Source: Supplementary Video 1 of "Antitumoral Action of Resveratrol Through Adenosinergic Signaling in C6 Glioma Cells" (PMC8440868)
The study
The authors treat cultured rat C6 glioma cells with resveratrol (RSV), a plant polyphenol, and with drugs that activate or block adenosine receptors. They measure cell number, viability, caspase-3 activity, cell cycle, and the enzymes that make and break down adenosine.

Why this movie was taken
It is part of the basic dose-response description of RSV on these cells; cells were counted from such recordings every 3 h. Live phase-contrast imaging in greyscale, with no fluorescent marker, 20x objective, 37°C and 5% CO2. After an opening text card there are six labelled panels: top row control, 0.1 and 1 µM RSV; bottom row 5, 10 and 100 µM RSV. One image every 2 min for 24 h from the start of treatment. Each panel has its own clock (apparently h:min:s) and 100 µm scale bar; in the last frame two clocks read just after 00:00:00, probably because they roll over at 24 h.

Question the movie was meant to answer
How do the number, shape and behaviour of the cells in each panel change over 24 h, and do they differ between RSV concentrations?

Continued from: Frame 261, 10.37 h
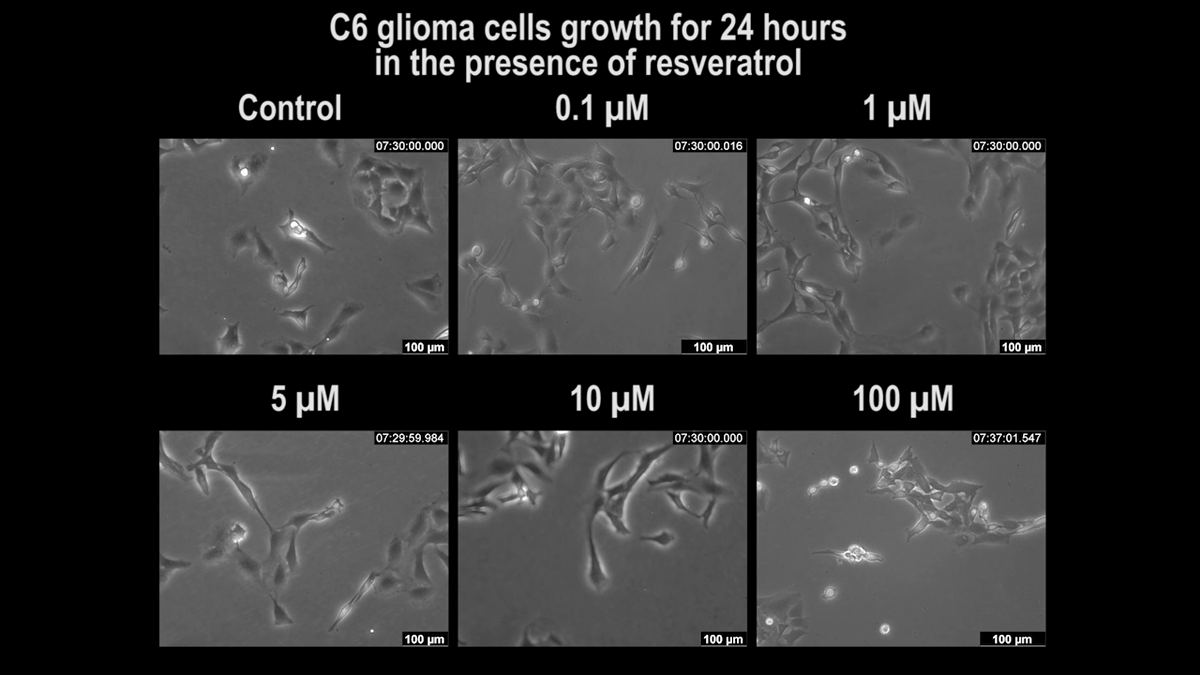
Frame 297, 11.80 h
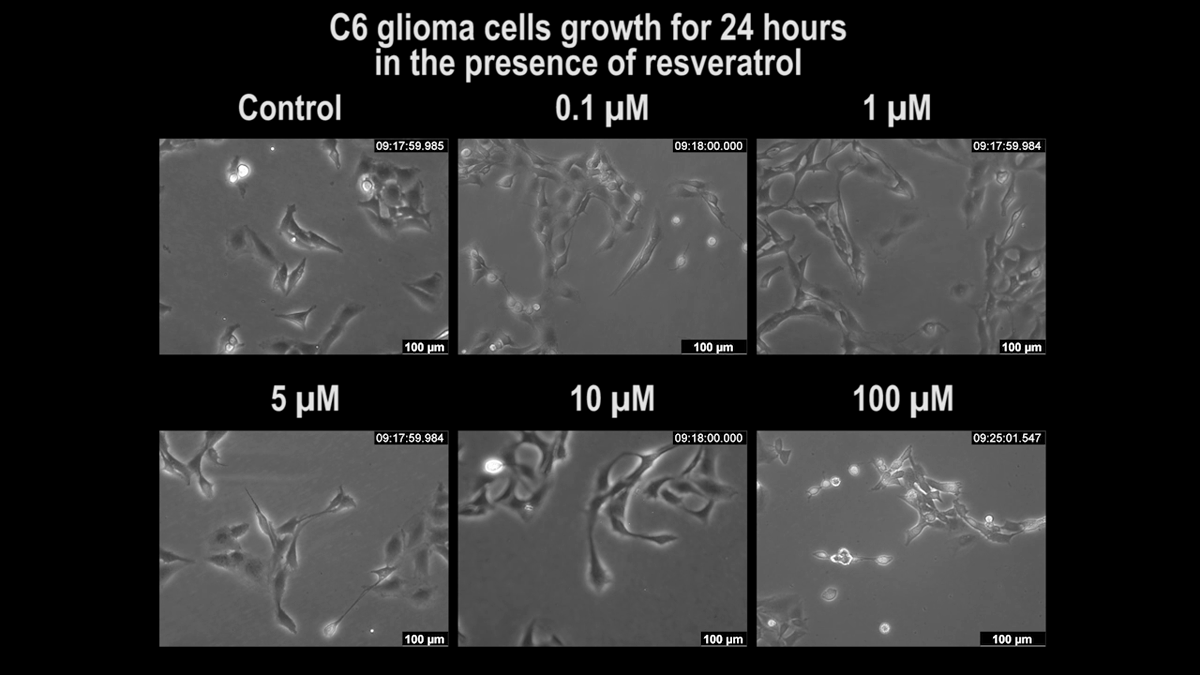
C6 cells still complete mitosis up to 10 µM, so there is no full division block by 9:18. A 5 µM cell is round by 7:48, double by about 8:20 and respread by about 9:00. A control cell low in the field rounds by 8:24 and is lobed by 8:42; at 1 µM, a round cell becomes two bodies by 8:24, then flattens. A new round cell at 10 µM is probably entering mitosis.

The cells also remodel their contacts. At 5 µM one long process loses its link to the neighbouring group, while another pair is drawn apart along a thin tether, probably by traction and rear retraction. The lone 10 µM cell links up with the nearby strand.

At 100 µM two cells move outward from the round cluster along thin processes, leaving a compact core. The round cell nearest the cluster ruffles, dims and becomes a flat oval by 9:19, so it can still rebuild adhesion. The formerly pointed cell does the opposite and stays round for a third hour without dividing, which fits mitotic arrest, lasting loss of grip or early death. Three isolated cells at 0.1 µM also stay round for about an hour, and one control daughter had been compact since the first minutes, so prolonged rounding is not unique to 100 µM.

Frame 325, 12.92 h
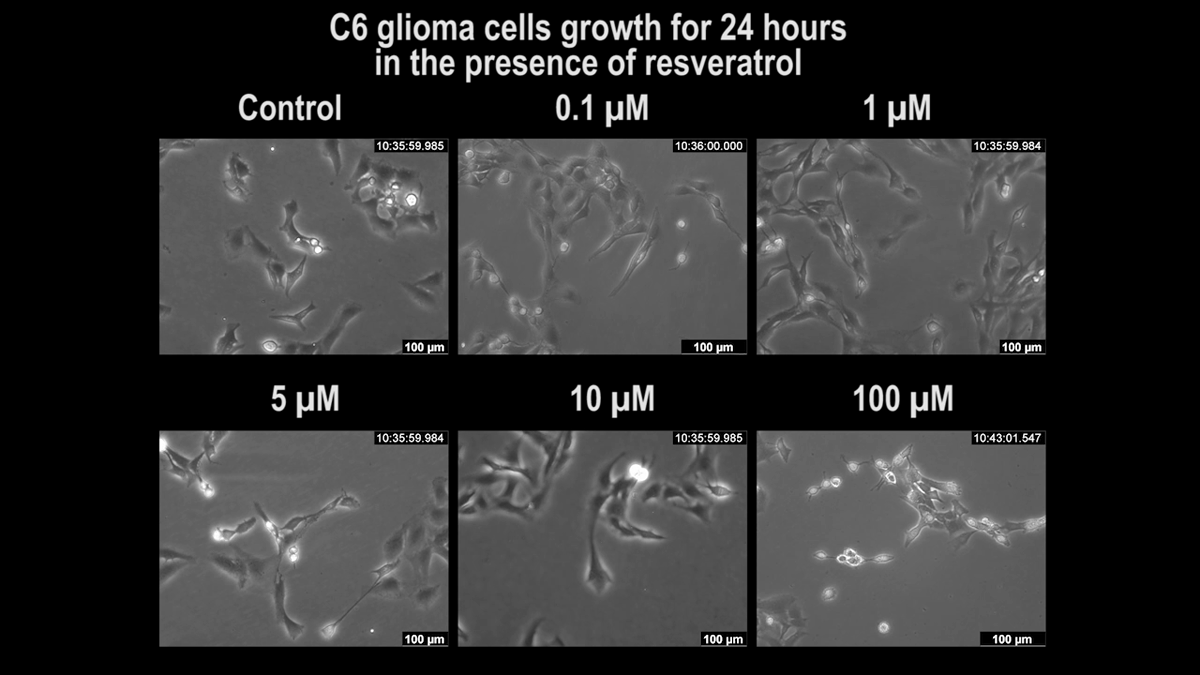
C6 cells now divide in quick succession at 5 µM: one beside the central group rounds by about 9:54, at least three more follow by 10:24, and by 10:36 one has elongated, perhaps as end-to-end daughters, while another is double. At 10 µM the round cell re-flattens by 10:12, then a cell in the arched strand rounds by 10:24 and is two-lobed by 10:36, breaking the arch as it gives up its adhesions. Control and 1 µM cells divide too. Mitotic entry this late is harder to credit only to cells already in G2 at treatment, so it argues against an early, complete S-phase block up to 10 µM. In control, the daughter that had stayed a compact ball since the first minutes flattens at about 9:36, so even nine hours of rounding can be reversible.

At 0.1 µM one long-rounded cell lets go, slides away between 10:12 and 10:24 and has left view by 10:30, so it detached.

At 100 µM a cell at the clump's edge rounds by about 9:55, leaving thin retraction fibres, and is a bright oval at 10:43. That looks like mitotic rounding, but 50 minutes without a furrow also fits mitotic delay or failing adhesion. The cluster's outlying cells become spindle-shaped, while its core stays compact.

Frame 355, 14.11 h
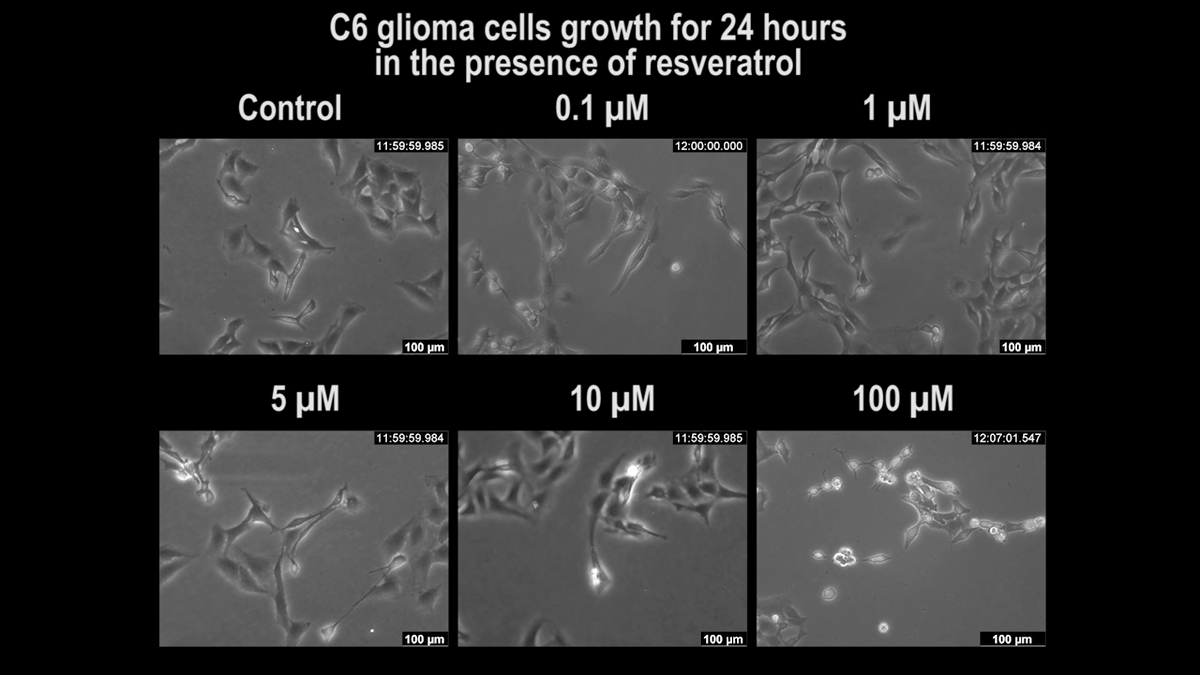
C6 cells from control to 10 µM finish the late wave of mitosis, and daughters re-adhere within about an hour. The large round control cell is two-lobed by 10:48 and flat by 11:24. The rounded 5 µM cells respread by 11:06 into a fuller group, which supports my division reading. At 0.1 µM one cell rounds by 11:06, is double by 11:24 and is flattening at 12:00; 1 µM shows similar pairs. Another isolated round 0.1 µM cell slides past its neighbour and leaves view between 10:48 and 11:06, so it too detached.

The 10 µM arch cell is less clear than I said: at 10:48 it is multi-lobed, and it stays compact and bright through 12:00. Blebbing late in division, overlapping daughters or early death could explain this. The foot of the long cell below it rounds by 11:48.

At 100 µM the trend reverses: cells along the clump's edge and its attached strand round up and shorten over 84 minutes, while a few stay spindle-shaped. The edge cell that rounded first becomes lobed at 11:07, but its lobes neither separate nor respread within an hour, so any division there is slow or has failed. Several others round without resolved daughters, which suggests weakening adhesion or stress, though mitosis is possible for some.

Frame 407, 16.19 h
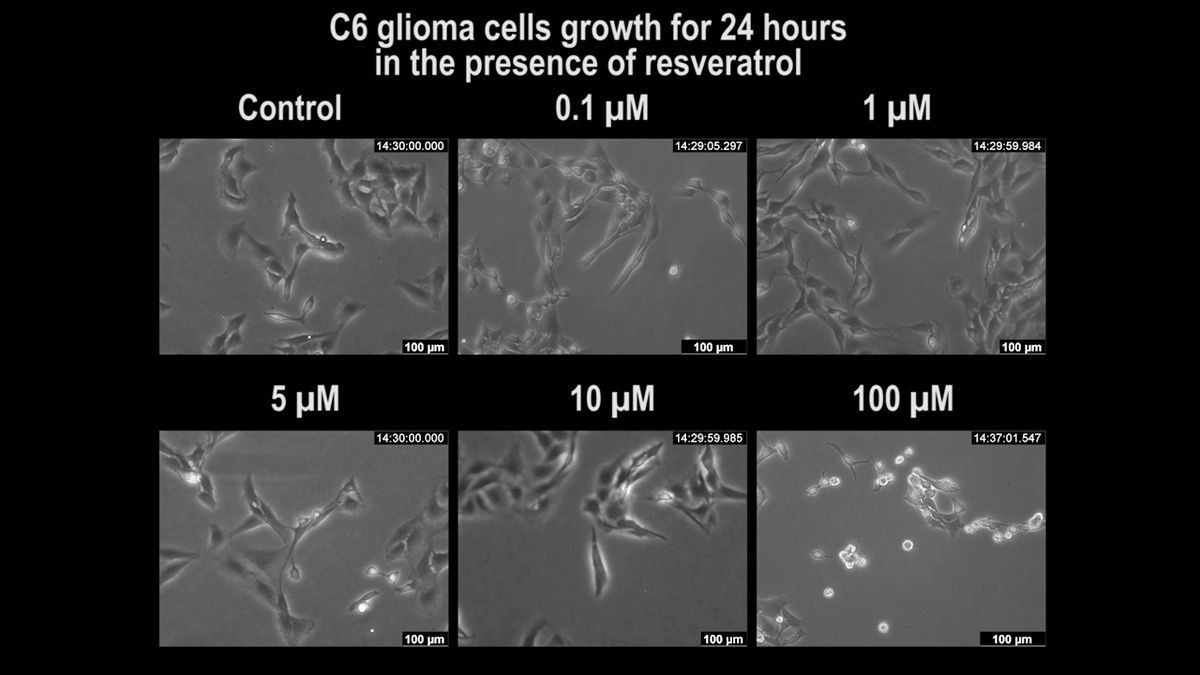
C6 cells keep dividing and re-adhering up to 10 µM, while more cells round up at 100 µM without resolved daughters. At 10 µM the bright arch cell has flattened by 13:42, which argues against the early death I considered. The long cell's foot flattens too, and its link to the group breaks at about 13:06. The group cell at the other end of the link is just then pulling in; it is round at 13:00, lobed by 13:12 and respreading from 13:24. Mitotic rounding of that neighbour therefore probably freed the separate spindle. At 5 µM the tethered cells let go and round by 13:18, one is double by 13:42, and at 14:30 a compact pair is joined by a thin thread, probably a late intercellular bridge. A 1 µM cell rounds by 14:06 and is now elongated and lobed.

At 100 µM the spindle that left the cluster rounds by about 13:25 and is drawn back against it by 13:49. A pointed cell at the tip of the main clump lets go at about 13:13, rounds by 13:49 and stays single and isolated, and the strand has become a row of beads. Adhesion is probably failing cell by cell, since some clump cells remain spread.

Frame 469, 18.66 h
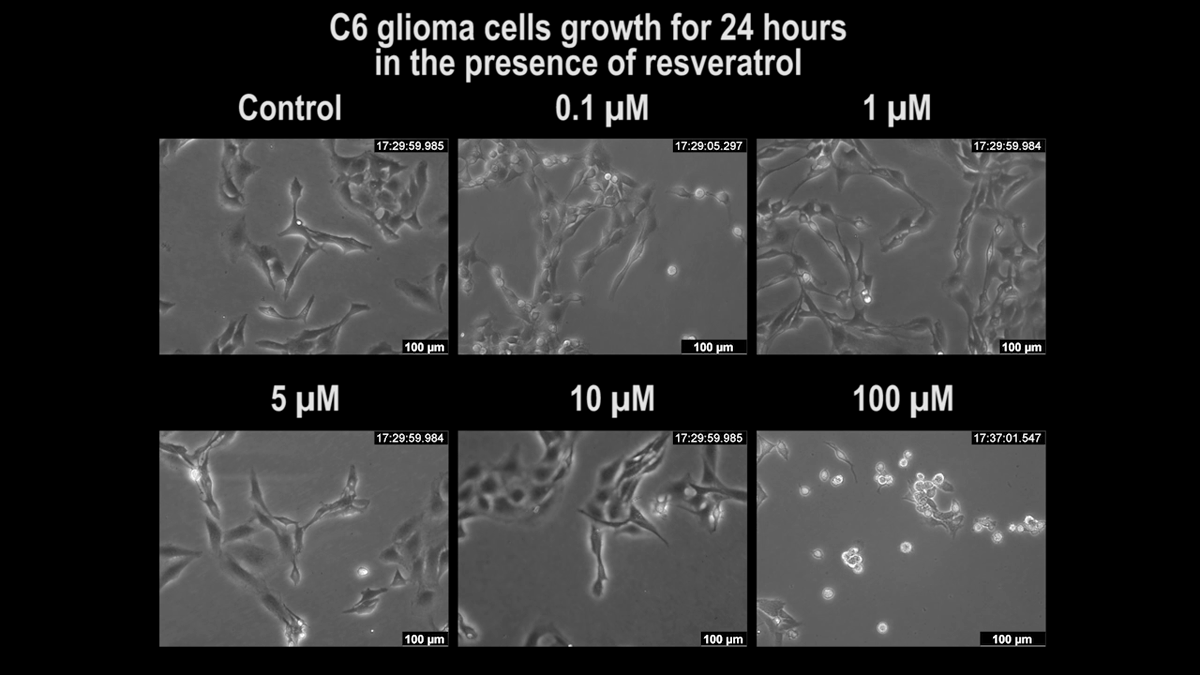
C6 cells up to 10 µM go through another round of mitosis, while those at 100 µM keep losing spread shape without a clear division. In the dense control group several neighbours round together by 15:36, break into smaller bodies by 16:00 and are mostly flat by 17:00. Their close timing may reflect shared ancestry. At 10 µM a round cell at 16:00 is elongated by 16:36 and flat by 17:00. The lone spindle there brightens, then appears as two bodies end to end, rejoined to the group, probably daughters. At 0.1 µM a long-rounded cell becomes lobed by 15:36 and then flattens, so prolonged rounding need not end in detachment. A bright, fragmented-looking cell low in the 5 µM field could be dividing or blebbing.

At 100 µM a cell beside the round cluster withdraws its process and rounds, and more clump cells round, yet a few spindles and spread cells persist. Most rounded cells remain in place, so adhesion is weakened rather than abolished; death cannot be judged.

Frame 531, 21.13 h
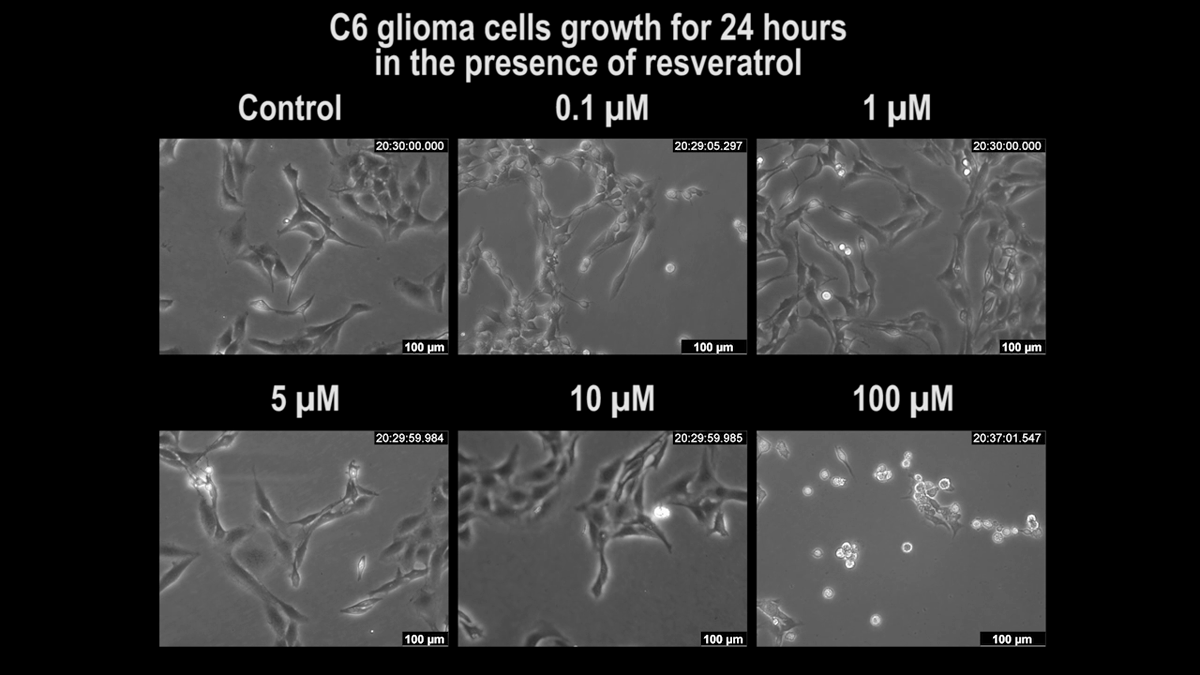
C6 cells up to 10 µM keep dividing past 20 h, while those at 100 µM stay largely rounded with no resolved daughters. At 1 µM a cell round at 20:00 is two bodies by 20:18, another rounds by 20:24, and the field is filling in. At 0.1 µM a cell near the long spindles rounds by 19:35, is double at 20:05 and is elongating at 20:29. The fragmented-looking 5 µM cells have flattened, which favours division over terminal blebbing, and a lone round cell there extends into a spindle. At 10 µM one strand cell rounds by 18:30 and flattens by 20:00; another is round from about 19:06, lobed by 19:30 and still compact at 20:30. That is slower than most divisions here, but one cell cannot establish mitotic delay.

At 100 µM the upper spindle shortens toward an oval and the strand stays beaded. Most isolated cells remain single and in place, consistent with arrest, weak adhesion or dead cells still attached. One that had been round and still since about 6 h begins to slide after 19:07 without spreading, so its hold is loosening. A few spread cells persist, so the response remains uneven.

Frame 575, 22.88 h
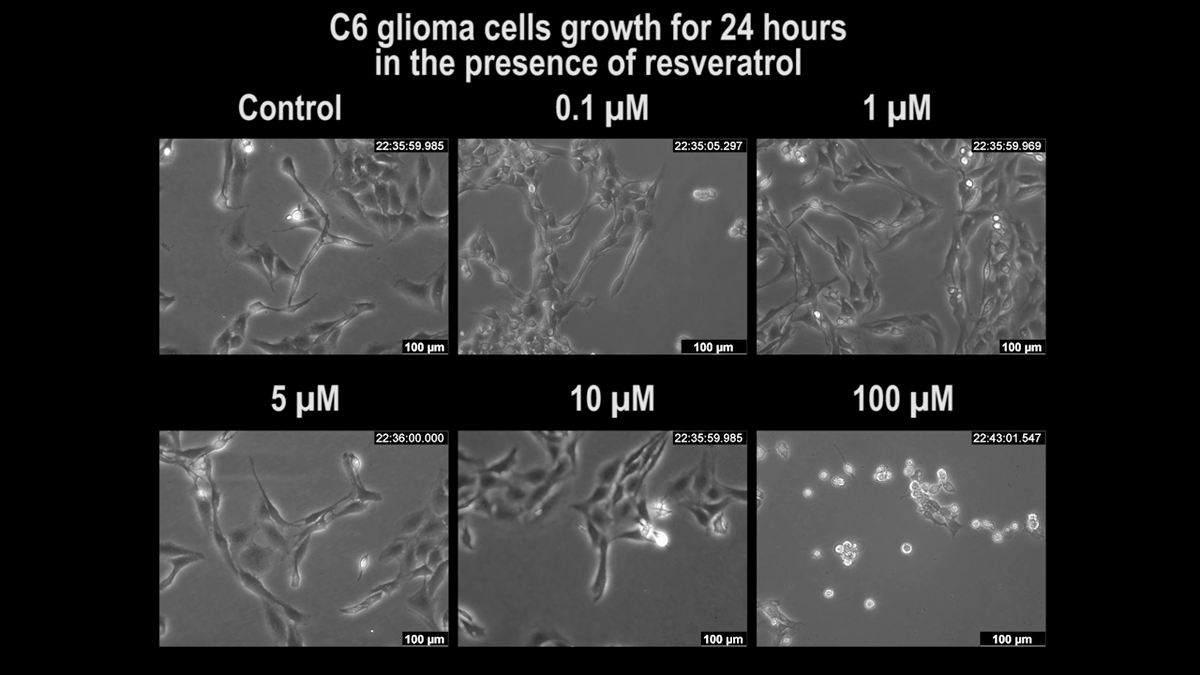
C6 cells up to 10 µM are still entering mitosis after 22 h. At 1 µM the cell that was round at 20:30 is double by 20:42, but its daughters stay compact until about 22:10. Another is round by 21:42, double by about 22:00 and dimming at 22:36. Cytokinesis therefore remains fast, whereas re-adhesion can take well over an hour. A control cell in the central star-shaped group rounds by 22:36, and clusters of rounded cells at 5 µM appear and flatten again.

The bright 10 µM cell has now stayed compact for over three hours and turns spiky, perhaps from retraction fibres or blebs. Failed division or early death is becoming more plausible than slow re-adhesion, while a neighbour has newly rounded beside it. The isolated 0.1 µM round cell slips from its place at 20:35 and is gone by 20:47, so it detached.

At 100 µM the upper spindle contracts to a small body on a thin process, consistent with failing adhesion. One large cell at the clump's edge elongates without clear daughters. Most isolated cells stay round and unmoved, so they could be arrested or dead but still attached, though the sliding one has moved roughly 20 µm further.

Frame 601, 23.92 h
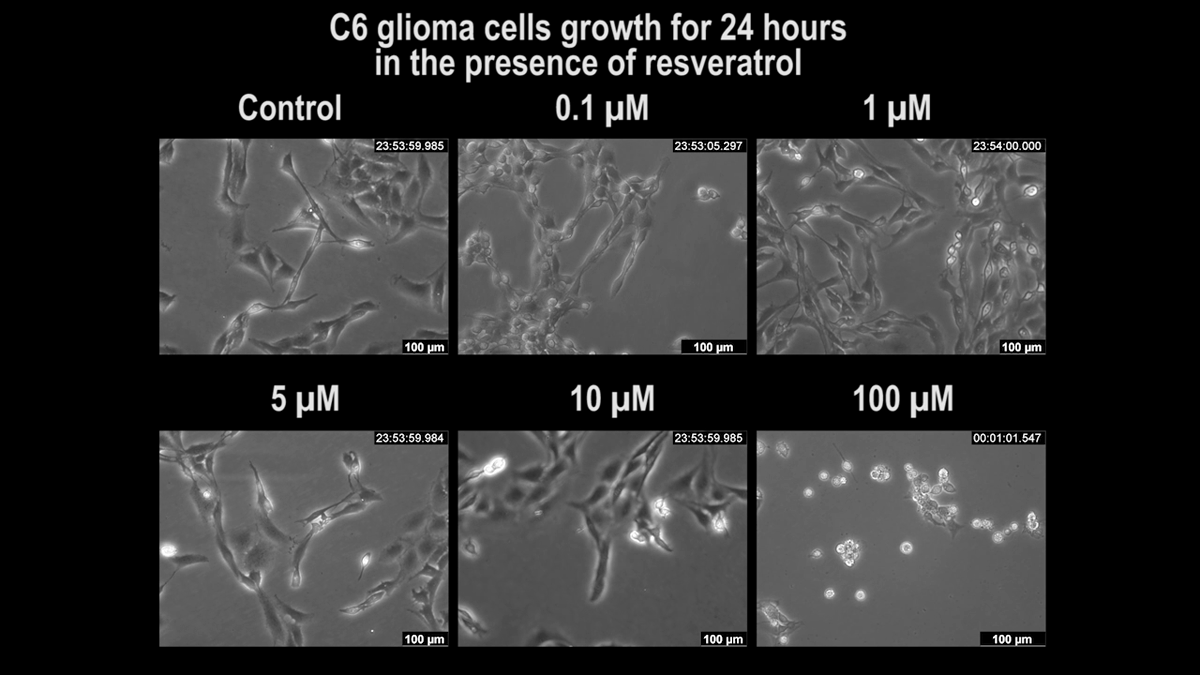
C6 cells up to 10 µM reach 24 h still dividing, so RSV at these doses has not imposed a complete cycle block. At 5 µM one cell rounds by 22:48, is lobed by about 23:18 and flattens by 23:42; another at the edge of the dense group rounds by 23:00, is double by 23:12 and soon spreads. The long-process spindle lets go of its neighbour, rounds by 23:18, becomes two bodies by 23:36 and elongates by 23:54, probably as daughters. At 10 µM the newly rounded neighbour divides by about 23:18 and starts to respread. Another cell rounds by 22:54 and splits at 23:24; one daughter stretches out, while the other stays compact against a spindle that has itself rounded by 23:42. The spiky cell stays compact, so failed division or early death remains likely for it alone. The round control cell flattens by 23:54, and 1 µM cells form new pairs.

At 100 µM, whose clock has rolled past 24 h, the round cells stay single, with no resolved daughters, and a few spread cells persist. Most are still, but one has slid about 60 µm since 19:07, so it grips poorly. Proliferation there is probably suppressed, but arrest, death and poor adhesion remain inseparable. Smaller dose effects need counts, given unequal starting densities and the repositioned 100 µM field.

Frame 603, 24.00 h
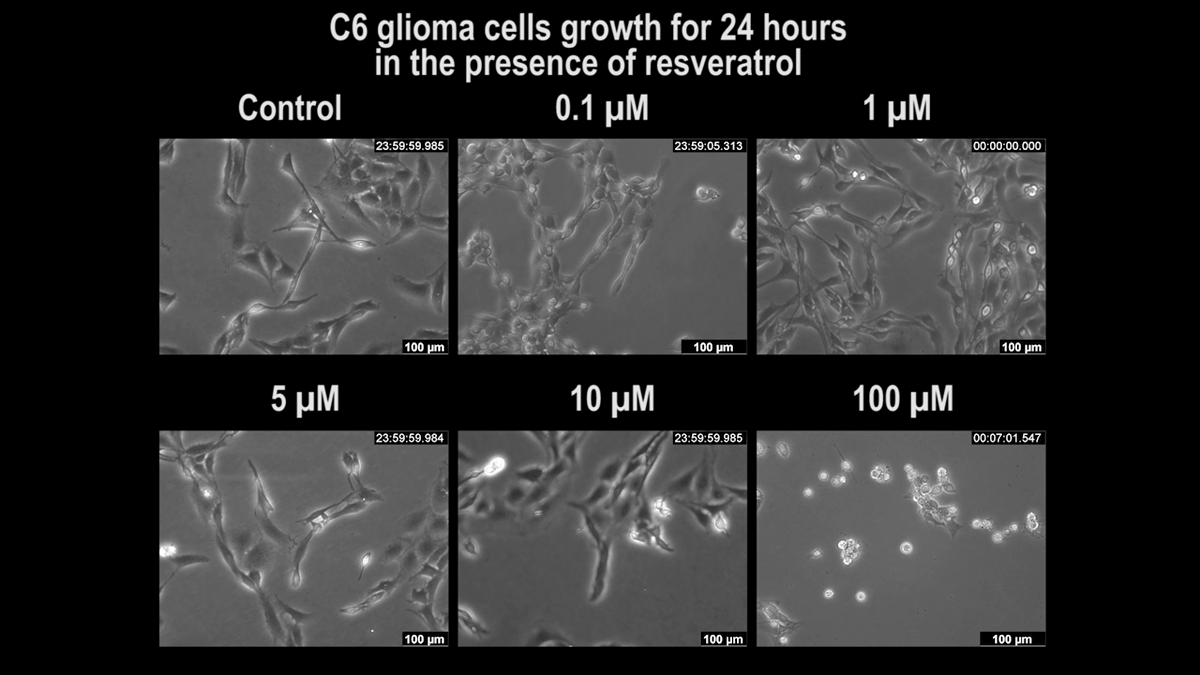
C6 cells at 1 µM are still dividing in the last six minutes: a single round cell in the upper part of the field becomes two bright bodies side by side, as expected when an actomyosin ring completes furrowing. A second round cell at that field's edge turns irregular and may also be dividing, but neither pair can respread before the recording ends.

At 10 µM the two compact bodies beside the upper group, a recent daughter and the neighbour that rounded against it, barely change; they overlap and can pass for one oval. The spiky cell stays compact. Control, 0.1 and 5 µM cells keep their spread shapes and contacts.

At 100 µM the round cells remain single and in place, and the clump keeps its few spread cells. The clear contrast is therefore between continued mitosis up to 10 µM and rounding without resolved division at 100 µM. Whether adenosine receptors mediate this is beyond what cell shape can show.

